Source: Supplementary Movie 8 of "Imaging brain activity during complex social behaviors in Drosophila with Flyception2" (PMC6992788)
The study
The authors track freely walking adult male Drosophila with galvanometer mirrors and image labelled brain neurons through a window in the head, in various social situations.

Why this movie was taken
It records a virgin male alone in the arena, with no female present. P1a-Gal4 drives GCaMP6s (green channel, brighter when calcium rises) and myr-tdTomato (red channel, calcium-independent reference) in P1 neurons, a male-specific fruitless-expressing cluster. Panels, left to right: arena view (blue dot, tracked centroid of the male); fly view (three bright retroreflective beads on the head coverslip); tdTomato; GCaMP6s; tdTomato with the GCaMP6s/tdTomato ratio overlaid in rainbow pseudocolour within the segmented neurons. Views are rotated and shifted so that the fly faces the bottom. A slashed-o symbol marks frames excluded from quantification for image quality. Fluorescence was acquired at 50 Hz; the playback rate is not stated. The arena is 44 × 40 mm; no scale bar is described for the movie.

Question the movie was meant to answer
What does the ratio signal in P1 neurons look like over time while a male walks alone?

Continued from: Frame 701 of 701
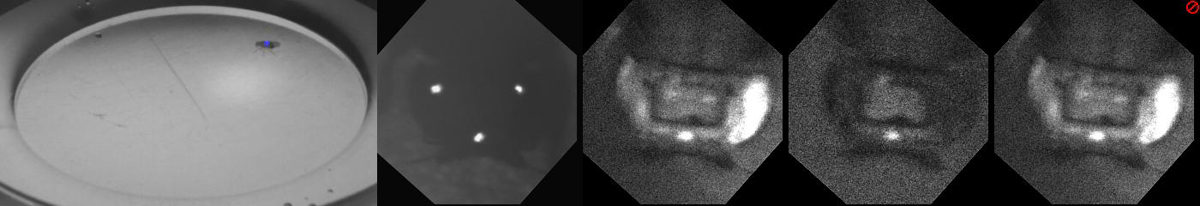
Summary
P1 neurons integrate pheromonal and other cues (PMC4695383), and in other work their activation promotes courtship and a persistent social state (PMC4749567). Here GCaMP6s reports their calcium, and the ratio to tdTomato reduces motion effects. A lone male travelled close to the wall around more than half the arena's perimeter, in stop-and-go bouts. He made short walks and pivots (frames 1–155), more stepping and turning (155–397), a sustained walk ending in a turn to the wall (397–471), pivots and wall contact (489–603), then his longest walk (603–691) and a final turn (691–701). If every 50 Hz frame is shown, this lasts about 14 s at roughly 6 mm/s on average, but the playback rate is unknown. P1 stayed near rest throughout the usable periods: tdTomato often resolved one or both sites, while GCaMP6s showed no clear matching spots, even when usable frames were averaged. Small ratio changes were brief and uncorrelated between hemispheres, which fits measurement noise better than a shared arousal signal. About a quarter of the frames were excluded. Without female cues, P1 excitation was probably too weak, and other circuits drove his walking.

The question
While the male walks alone, the P1 ratio stays mostly low. It has modest, patchy fluctuations but no convincing sustained bilateral rise, and it does not consistently follow walking, pausing or turning. Frames 367 and 577 show this well: tdTomato marks P1 sites, their ratios are low to modest, and GCaMP6s lacks distinct spots. The walk over 603–691 agrees. Frames 1 and 231 show higher values on one side; the 231 rise came as movement smeared its reference and scattered light raised the glow on that side, and it reversed by 233. The paper's companion recording of a courting male (Supplementary Movie 9) shows what activation looks like: the ratio climbs in both hemispheres together for many frames, a GCaMP6s spot appears at the compact site, and its mean excess over the surrounding glow is about 35%, against about 11% here. The answer is still partial. Strong, lasting activation is unlikely, but weak changes could be missed, excluded moments such as frame 701 are unknown, and this is one male in one short recording.

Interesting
1. The male progressed around the arena in one overall direction, within a few millimetres of the wall (1, 231, 367, 577, 701). In other work flies spend most of their time at arena edges, explained by directional persistence and local attraction to walls (PMC3468593). I am confident of the path but unsure of the cause; an individual turning bias is also possible. Repeated trials, mirrored camera checks and open or differently shaped arenas would separate these.

2. A third, higher-ratio patch appeared briefly near the midline at the same place three times (375, 457, 489), with tdTomato slightly above its surroundings. It is probably the P1 commissure (PMC4749567) rather than active cells, because a weak reference inflates the ratio (moderate confidence). Volumetric imaging, with calcium-insensitive GFP replacing GCaMP6s as a control, would test it.

3. The male repeatedly turned to face the wall (near 33–57, 265–273, 381–391, 469–483 and 569–617), and the head then often left its best focus, with smooth eyes and visible face tissue. At several of these turns his body also tilted upward in the arena view, so he was probably raising his forebody to explore or climb (moderate confidence). P1 is therefore least well measured during this behaviour. Side-view video with head tracking would confirm the posture, and faster refocusing would reveal whether P1 responds.

